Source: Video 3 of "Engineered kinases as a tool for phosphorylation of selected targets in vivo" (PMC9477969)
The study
The authors fuse the catalytic domain of a kinase to a small protein binder that recognises a fluorescent protein, aiming to direct the kinase to one tagged target in Drosophila embryos. One kinase is Rok (N-Rok), whose target here is Sqh, the myosin II regulatory light chain.

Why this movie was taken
It tests a version carrying 2m22, a DARPin that binds mCherry, during dorsal closure, when the lateral epidermis from both sides converges at the dorsal midline over the amnioserosa. All four panels are dorsal views of live embryos with Sqh::mCherry (magenta); enGal4 drives the constructs in epidermal stripes (posterior compartment of each segment). Top left: control, no kinase. Top right: N-Rok::2m22. Bottom left: N-RokDead::2m22, catalytically inactive. Bottom right: N-Rok::vhhGFP4, whose binder recognises GFP, shown in a rotated, cropped field with its own scale bar. The stripes have no separate marker. One image every 10 min; printed clock 0 to 260 min; the bottom left panel is black by the last frame. Scale bars 50 µm.

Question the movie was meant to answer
How do Sqh::mCherry distribution and dorsal closure compare among the four conditions?

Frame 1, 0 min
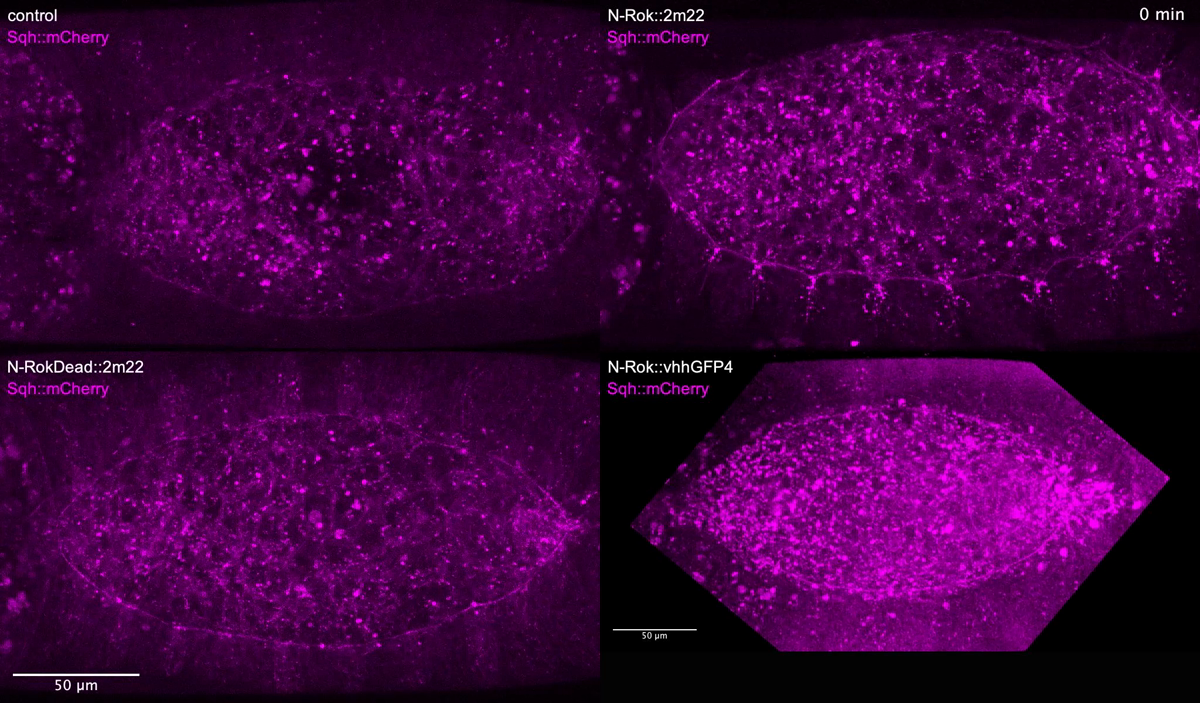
Dorsal closure has the lateral epidermis drawn over the amnioserosa, a sheet of large, flat cells covering the dorsal gap. In normal embryos, amnioserosa cells pulse and shrink while an actomyosin cable along the epidermal leading edge helps pull and straighten that front; the flanks then zip together from the two corners. Rok powers this by phosphorylating Sqh, which activates myosin II and favours its assembly into filaments. Here the engineered Rok should do so only in engrailed stripes, and only where its binder can grip mCherry. The dead kinase tests binding alone, and vhhGFP4 tests an active kinase without its anchor.

All four embryos are still open, with an eye-shaped amnioserosa and a thin Sqh line along at least part of its border. With N-Rok::2m22, Sqh is already gathered into bright clusters at regular intervals along one flank, trailing into the epidermis, and the front is slightly scalloped there. That spacing fits engrailed stripes, so local myosin activation is probably under way. The dead kinase gives only faint, diffuse epidermal bands, perhaps Sqh retained by binding; control and vhhGFP4 lack comparable clusters. The many bright amnioserosa puncta occur in every embryo, so they cannot be attributed to the targeted kinase.

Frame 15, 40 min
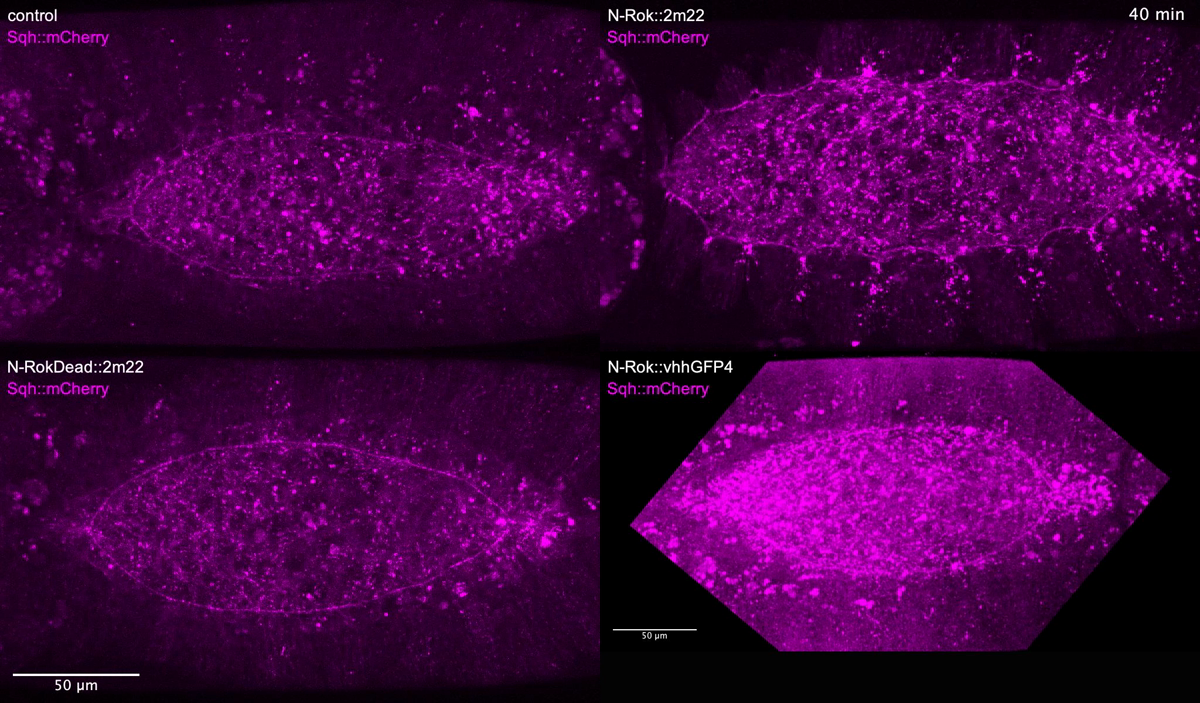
The lateral epidermis advances in all four embryos, so closure is still running with the targeted kinase present, but its front is being deformed stripe by stripe. With N-Rok::2m22, Sqh clusters now mark both flanks at segmental spacing, about 30 µm apart. The second row emerges as that flank moves dorsally into view, so its clusters need not be new. The front is notched away from the amnioserosa at the clusters, while the epidermis between them bows forward in lobes. Excess myosin activity in engrailed cells is probably shortening them dorsoventrally and holding back their edge, while neighbouring cells keep advancing; a light-recruited Rok also makes Sqh foci with local cable invaginations in these stripes (PMC12135000).

The control and dead-kinase fronts instead form smooth arcs with a clearer Sqh line and tapering corners, as expected from continuous cable tension. The dead kinase's bands have weakened, but the strongest still lie where they were, so some Sqh retention by binding, or brightening of bound mCherry, remains possible. The vhhGFP4 embryo also narrows without stripe clusters or notches, suggesting that active kinase needs its anchor; its whole-field brightness swings are not myosin changes.

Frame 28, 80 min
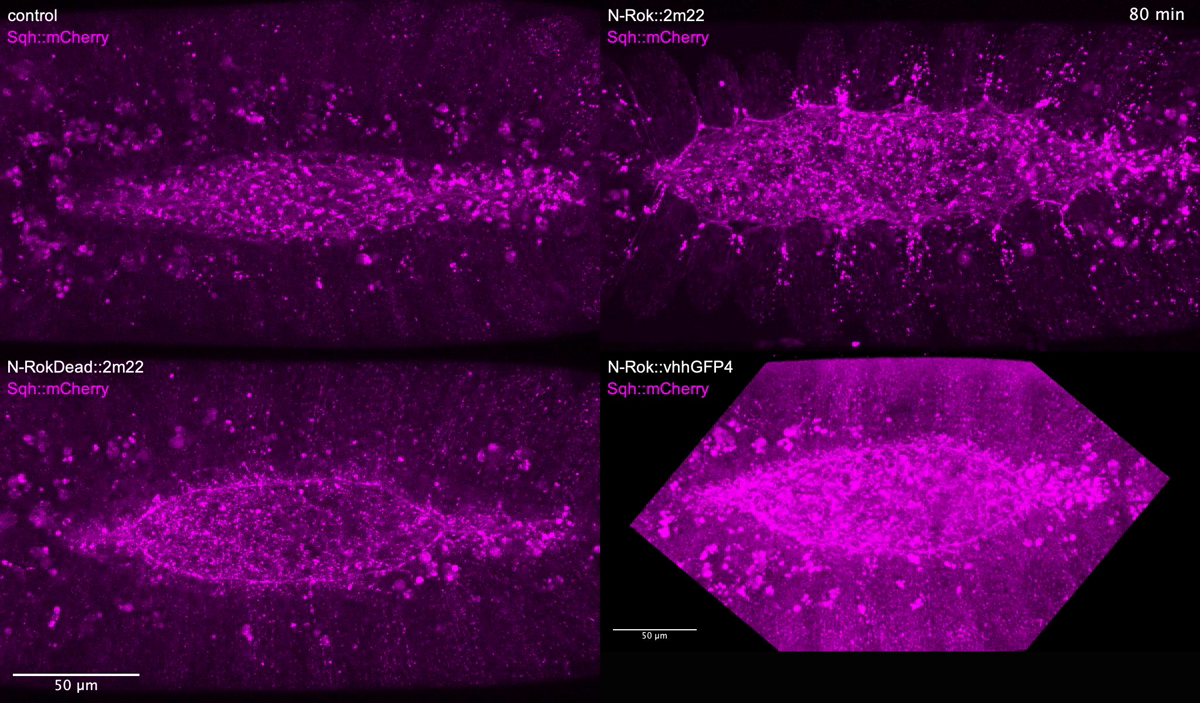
Closure continues in all four embryos, and targeted Rok so far distorts the front more than it slows it. The N-Rok::2m22 opening has lost about a third of its width, an absolute narrowing similar to the control and dead-kinase embryos. The amnioserosa is likely still pulling: its Sqh signal grows denser as the sheet shrinks, as it does in the control. In sister movies with marked nuclei, enGal4 is active in only scattered amnioserosa cells, so most of this sheet probably lacks the construct.

The N-Rok::2m22 stripes stay pinned at their notches, with Sqh clusters strung dorsoventrally into the epidermis, while the tissue between them bulges in rounded lobes, most strongly toward one end. Dark furrows separate the lobes near the opposite end, perhaps where contracting stripes draw the surface inward. Persistent clusters at the same notches support sustained local contraction.

The dead-kinase front remains smooth and its opening shortens from both corners, consistent with zippering, whereas the N-Rok::2m22 corners are irregular. The vhhGFP4 epidermis shows only faint, diffuse bands, so such bands need not reflect mCherry binding. Large bright clumps now lie beside the still-open amnioserosa in the control, dead-kinase and vhhGFP4 embryos; their identity is unknown.

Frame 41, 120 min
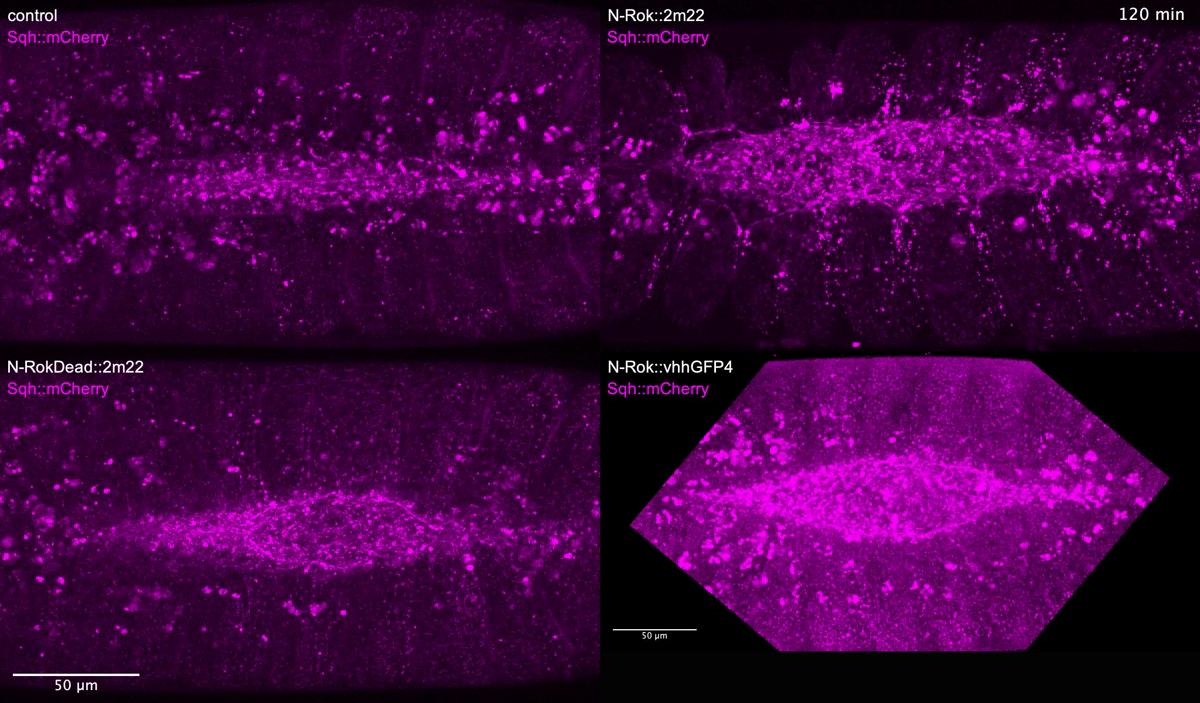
The N-Rok::2m22 amnioserosa begins to part from the epidermis. At the presumed anterior end, dark pockets open between the shrinking sheet and the front, and the leading-edge Sqh line spans them unsupported like a string across each notch. The tip of the sheet has drawn back by roughly 15 µm while the two fronts beside it remain apart, so this is not zippering. Amnioserosa pull opposed by contracting stripes probably overloads the attachment, although the sheet sinking out of focus there cannot be excluded.

Elsewhere the opening still narrows by about a quarter, close to the front-to-front change with the dead kinase, so any lag in width is slight. The dead-kinase embryo zips cleanly: its corners converge and the opening shortens from roughly 120 to 80 µm, leaving a tapering Sqh-rich tail that is probably amnioserosa slipping beneath the newly joined epidermis. The control is a slim strip with a bright line along its middle, perhaps the seam already forming.

The N-Rok::2m22 Sqh clusters now extend as longer punctate rows deep into the epidermis, so myosin is assembling along much of each stripe, not just at the front. Faint dotted rows also appear in the dead-kinase epidermis, but the front stays smooth there. Any Sqh retention by binding is therefore not enough to deform it. The vhhGFP4 front also narrows smoothly.

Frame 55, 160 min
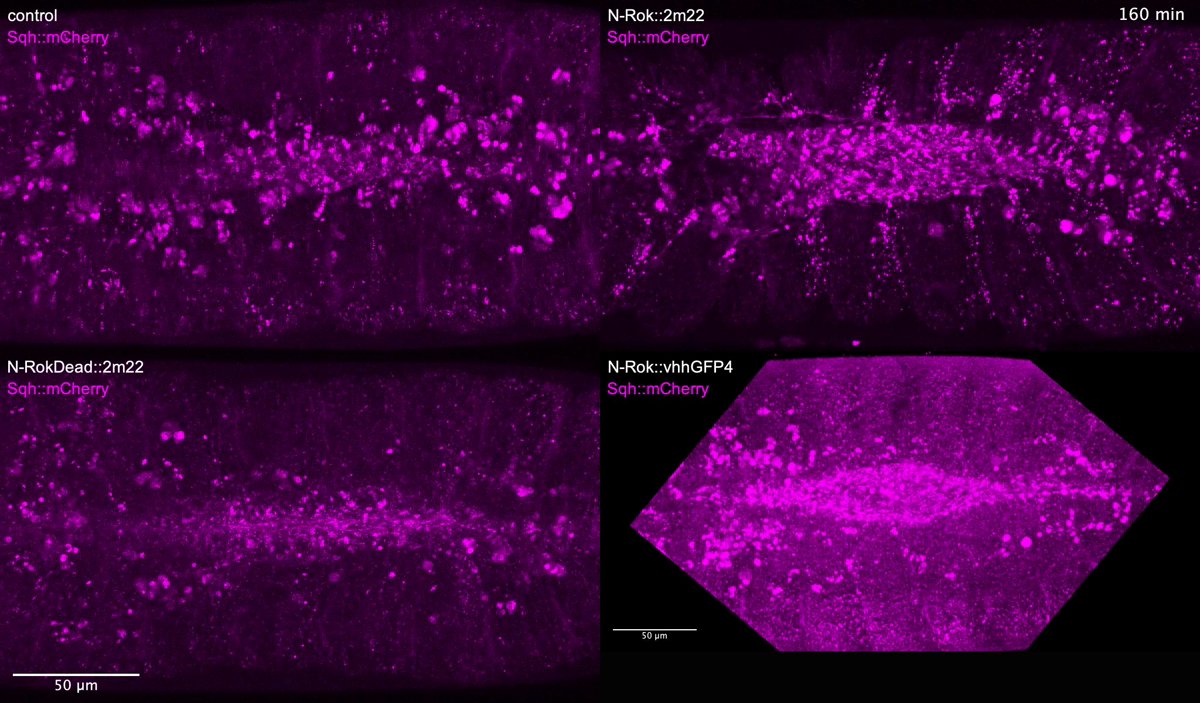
The N-Rok::2m22 embryo stays open, and its amnioserosa has now pulled away from the epidermis at the presumed anterior end. The sheet ends in a blunt, ragged edge that has drawn back about 10 µm more since 120 min, while the flanks beside it have not met. One front hangs as a taut Sqh line separated from the amnioserosa by a thin dark slit, and the opposite front lies farther off across a wider gap. With this attachment lost, the amnioserosa can no longer drag that part of the epidermis dorsally. The sheet that remains narrows by only about a tenth in 40 min.

Its stripes still carry Sqh, now in longer, partly paired dotted rows, perhaps aligned with the edges of stretched cells. Sustained contraction there probably opposes dorsal advance; activating Rho in engrailed strips likewise keeps epidermal cells from elongating (PMC9148979).

With the dead kinase, the last eye-shaped opening narrows to a slit and is gone by about 150 min, leaving a Sqh-rich midline band that is probably compressed or internalised amnioserosa at the seam. The control's band has hardly narrowed since 120 min, so that embryo may have sealed earlier, though its blurred outline makes the moment uncertain.

The vhhGFP4 embryo remains open too, but it was wider at 120 min and narrows by about 16 µm, roughly four times as far as N-Rok::2m22, with smooth tapering corners. Active kinase without its anchor therefore causes no comparable hindrance.

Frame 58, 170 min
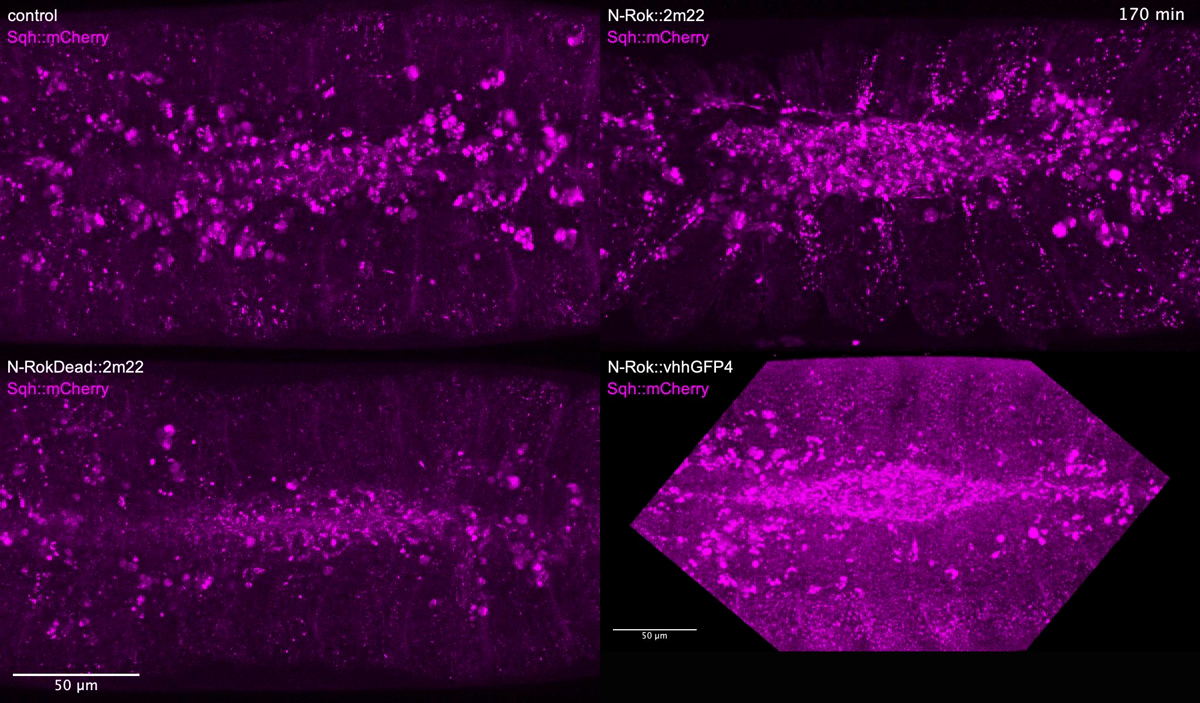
Once the epidermis has closed, the amnioserosa beneath the seam loses its order. With the dead kinase, the compact midline Sqh band becomes shorter, looser and more granular, and the control's residual band breaks up in much the same way. In normal embryos, internalised amnioserosa cells form a rod along the dorsal midline and die by apoptosis (PMC4718732), so this is probably the start of that process. The large bright clumps around the control band change position within ten minutes, but they have flanked the midline since before closure, so they are not a response to the dying tissue.

The N-Rok::2m22 embryo barely narrows, and its amnioserosa stays exposed as a dense, Sqh-rich patch, still set back from both fronts at the presumed anterior end. Sqh rows persist in the stripes, while the epidermis remains deeply lobed between furrows, as expected if stripe contraction is folding the sheet instead of letting it advance. The taut line along one front still runs free of the patch, so edge tension probably survives there without amnioserosa attached to it. The vhhGFP4 opening narrows slightly and keeps its smooth, tapering shape.

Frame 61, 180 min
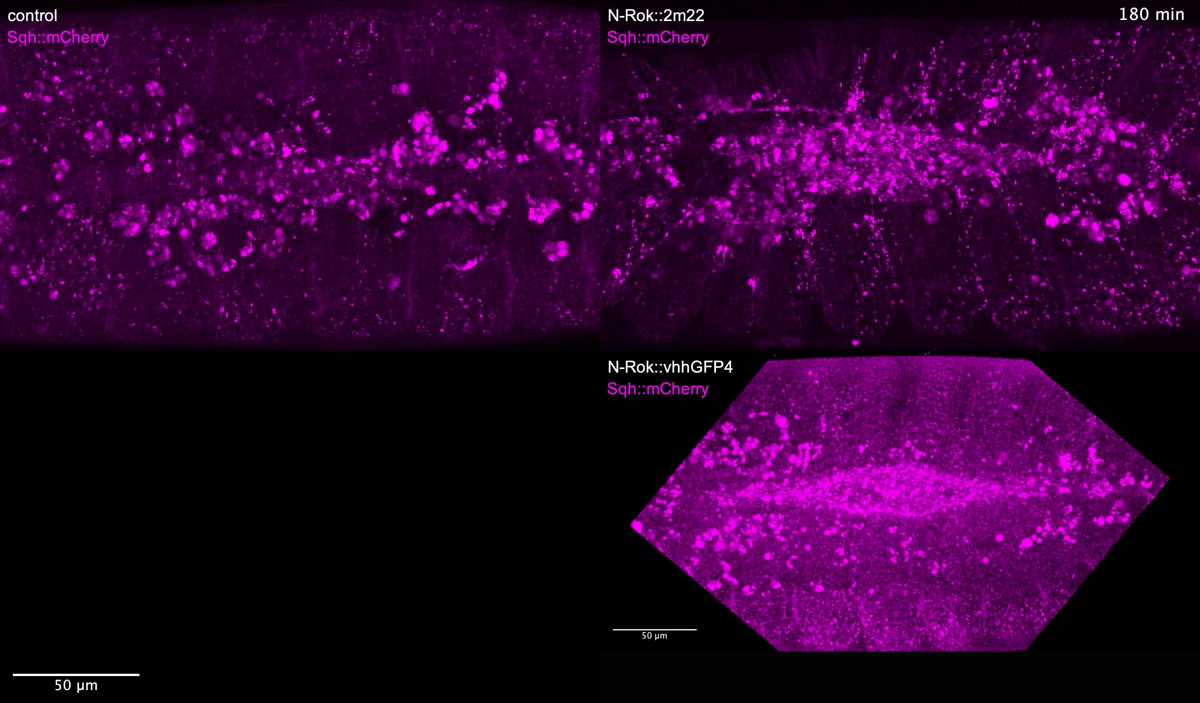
The N-Rok::2m22 embryo remains stalled with its amnioserosa exposed, about 30 min after the dead-kinase embryo sealed. The Sqh-rich patch hardly narrows and its outline becomes more ragged, while dotted Sqh rows persist in the epidermis on both flanks. Myosin therefore remains assembled in the stripes, where its pull probably still resists closure. At the presumed anterior end the gap between amnioserosa and fronts persists, with bright clumps lying in part of it, and the taut line still spans one side. What is left of the edge cable there is not coupled to the amnioserosa, which may be why neither force closes the hole.

In the control, the residual midline band loosens further, and the large bright clumps shift again, now lying mostly in rows on either side of the midline. Macrophages, pericardial cells or other internal tissue could look like this, and they remain unidentified. The vhhGFP4 opening narrows at most slightly and keeps its smooth, tapering ends.

The dead-kinase recording has ended, so its blank panel is not a loss of Sqh; that embryo had already closed.

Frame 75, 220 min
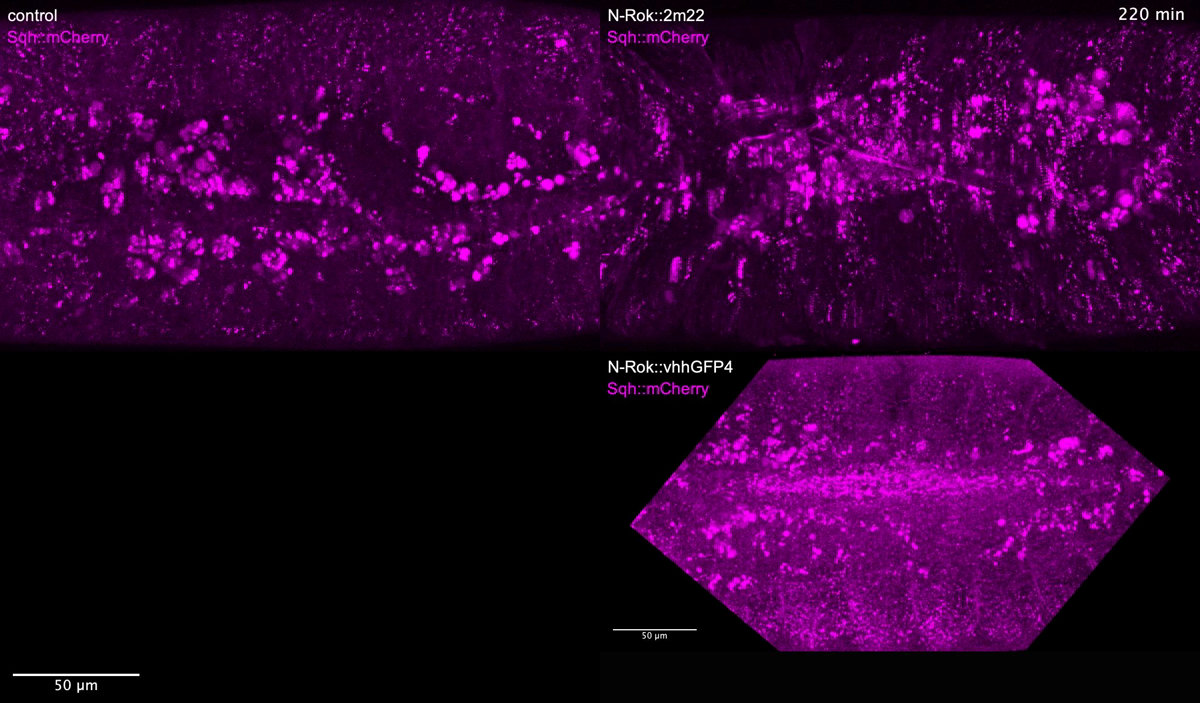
The vhhGFP4 embryo now nearly closes, while the N-Rok::2m22 embryo loses its exposed patch without forming a clean seam. With vhhGFP4, the Sqh-dense lens flattens to a straight, slender band about half as wide, so unanchored kinase leaves orderly closure intact, only later in this embryo.

The N-Rok::2m22 amnioserosa draws back farther from the presumed anterior end, stays dense until about 210 min, then breaks into irregular clusters. Straight Sqh lines cross the midline region, perhaps loosened lengths of edge cable, and dotted rows in the epidermis start to slant toward the detached end, suggesting puckering under uneven tension. Some amnioserosa may be degenerating, but complete closure is not evident. Comb-like smearing from movement during acquisition, also seen in the control, probably reflects early muscle twitching and limits the reading.

The control's residual band disappears, leaving bright clumps in rows beside a clear midline. Similar clumps flank vhhGFP4's amnioserosa before it has closed, so they mark something other than clearance of internalised tissue, perhaps pericardial cells or other deep tissue.

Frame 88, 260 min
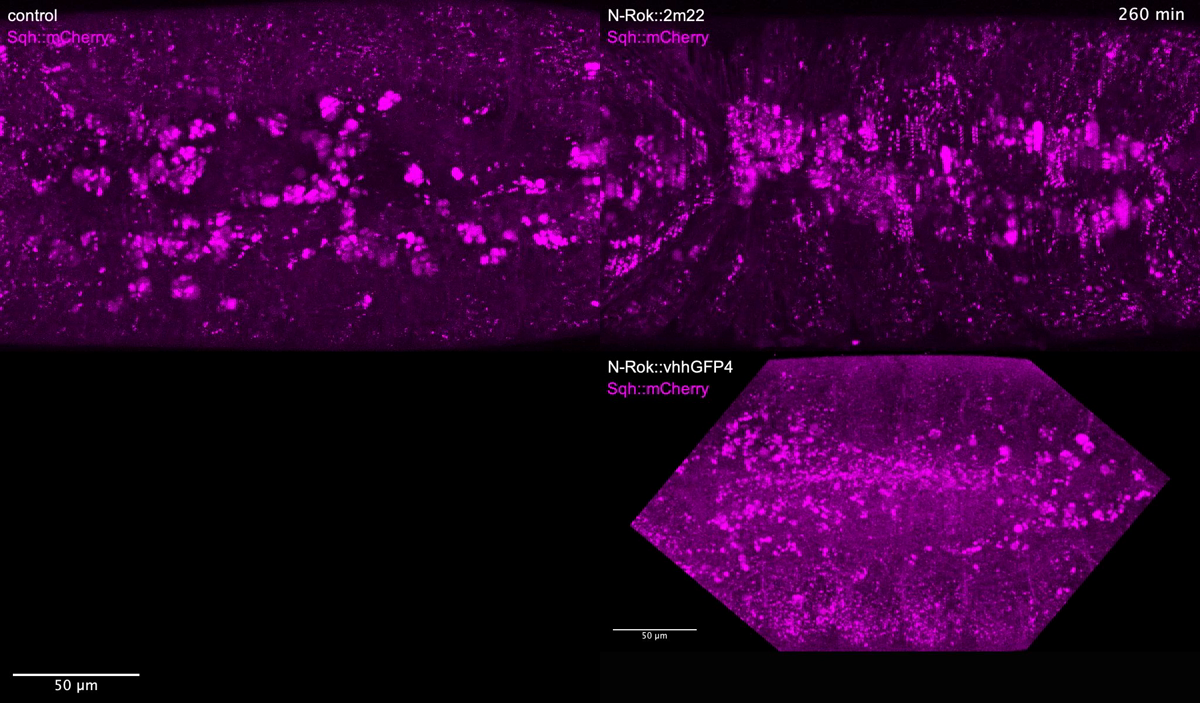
The vhhGFP4 embryo appears to finish closure and enters the same aftermath as the control and dead-kinase embryos. Its straight midline Sqh band loosens into scattered granules and loses its sharp edges, fitting amnioserosa that is now internalised and disassembling. An active kinase without its anchor thus still allows orderly closure.

The N-Rok::2m22 embryo forms no comparable straight seam. Where the amnioserosa had detached, the epidermis of both flanks is drawn toward a point: by 250 min its folds and dotted Sqh rows radiate like spokes from one spot filled with bright clumps, with an irregular, Sqh-rich patch beside it. The flanks have probably gathered the torn end into a pucker instead of pairing segment by segment. In the sister Sqh::GFP movie, where nuclei mark the stripes, targeted Rok also ends with stripes converging on a rosette at the anterior end. Whether a hole remains here or the tissue has sealed crookedly cannot be resolved. The straight lines crossing the midline at 220 min are gone by 230, so they are poor evidence for lasting tension.

The control keeps its continuous epidermis while its bright clumps shift back and forth beneath, more like passive displacement by body movements than directed migration.

